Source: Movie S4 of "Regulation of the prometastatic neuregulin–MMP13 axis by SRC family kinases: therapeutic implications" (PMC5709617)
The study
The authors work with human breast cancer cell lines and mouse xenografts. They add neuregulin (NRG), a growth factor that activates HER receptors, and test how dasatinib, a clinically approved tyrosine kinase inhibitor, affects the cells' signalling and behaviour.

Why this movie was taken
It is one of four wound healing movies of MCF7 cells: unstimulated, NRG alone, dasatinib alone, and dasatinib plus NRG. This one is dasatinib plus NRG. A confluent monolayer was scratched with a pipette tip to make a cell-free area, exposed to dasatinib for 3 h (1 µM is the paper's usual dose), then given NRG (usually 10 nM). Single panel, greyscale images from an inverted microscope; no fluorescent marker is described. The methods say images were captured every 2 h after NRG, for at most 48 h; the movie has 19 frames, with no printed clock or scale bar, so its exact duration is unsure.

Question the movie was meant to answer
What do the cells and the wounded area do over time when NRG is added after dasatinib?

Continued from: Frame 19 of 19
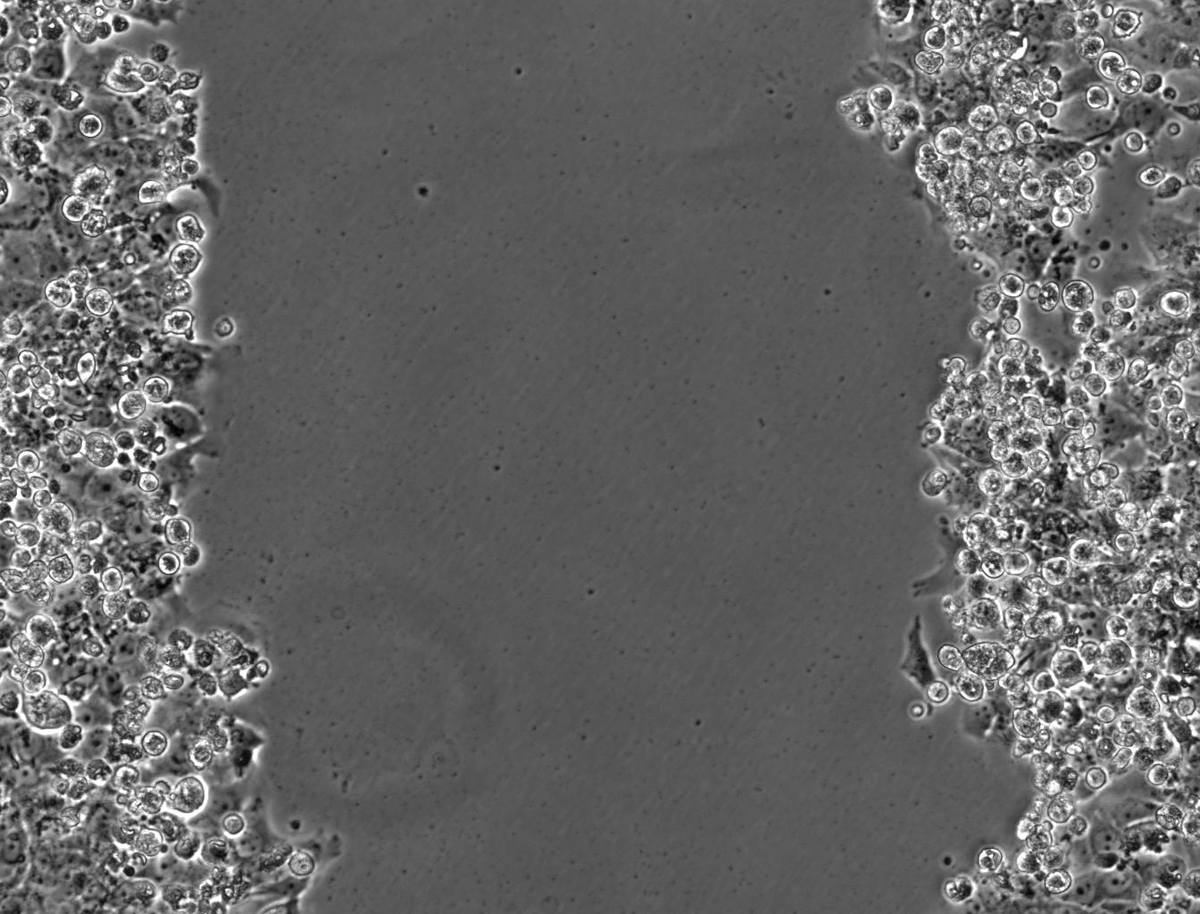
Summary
MCF7 cells normally close a wound when border cells extend lamellipodia, grip the substrate and pull joined neighbours forward. Neuregulin should strengthen this drive through HER3/HER2 signalling; dasatinib probably weakens the Src-family-dependent adhesion turnover it needs. Times assume 2 h per frame. Early on (frames 1–7, 0–12 h), the sheets stayed cohesive and border cells crept forward in places, including one flat multicellular lobe, so the wound narrowed by about 5%. From frames 8–10 (14–18 h), rounded, refractile cells accumulated in the lobe-side sheet and gaps opened between its cells; by frame 12 (22 h) the lobe's front had withdrawn, leaving a thin film, and the opposite sheet was also studded. From frames 14 to 19 (26–36 h), rounded cells crowded both sheets and internal gaps in the lobe-side sheet joined into a large clearing. Border cells still extended processes and re-spread, but retraction and cell loss cancelled these gains, and the wound ended only about 4% smaller than it began. The rounding probably reflects mostly detachment and early death, with some division possible.

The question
When neuregulin follows dasatinib, the cells keep protruding locally but do not close the wound. Frame 7 shows the modest early advance, frame 12 the lobe's withdrawal, and frame 19 a gap still wide open between sheets full of rounded cells. The companion movies supply the comparison over the same 19 frames: the wound shrank by about 32% without stimulation, was almost closed by frame 12 with neuregulin alone, and did not shrink with dasatinib alone (about 1% larger at the end). Dasatinib therefore blocked nearly all of the closure that neuregulin drives, and the basal migration too; intrinsic slowness does not explain it. The early 5% advance, against about 1% with dasatinib alone, hints at a small residual neuregulin response, but one field per condition cannot establish it. The failure was already clear before heavy rounding, so impaired motility comes first; later, cell loss adds to it. The movies do not show which kinase is responsible, and the exact timing remains uncertain.

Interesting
First, heavy rounding began late and reached the two sheets at different times (frames 8–10, then 10–12). The dasatinib-only sheets also filled with rounded cells towards the end, while sheets without the drug stayed mostly flat, so the rounding follows dasatinib rather than medium run-down. It looks denser with neuregulin added, but from one field each I hold that loosely; local adhesion or crowding may set the timing. Live annexin V and DNA-dye imaging with a histone reporter, in all four conditions and repeat fields, would separate death from mitosis.

Second, the lobe-side sheet opened internal holes beside elongated cells (frames 8–19), which joined abruptly at frame 18. Contractile tension may exceed weakened cell–substrate or cell–cell adhesion; I hold this moderately. Laser cuts, traction microscopy and low-dose blebbistatin, with paxillin and E-cadherin imaging, would test it.

Third, swollen, granular, vacuolated bodies lie among the rounded cells at frames 18–19. They could be dying cells or tight clusters, but in other work MCF7 cells deprived of matrix invade one another by entosis (PMC12524069). My confidence in that is low. Two-colour cell mixing with confocal imaging and ROCK inhibition would show whether cells are internalised.

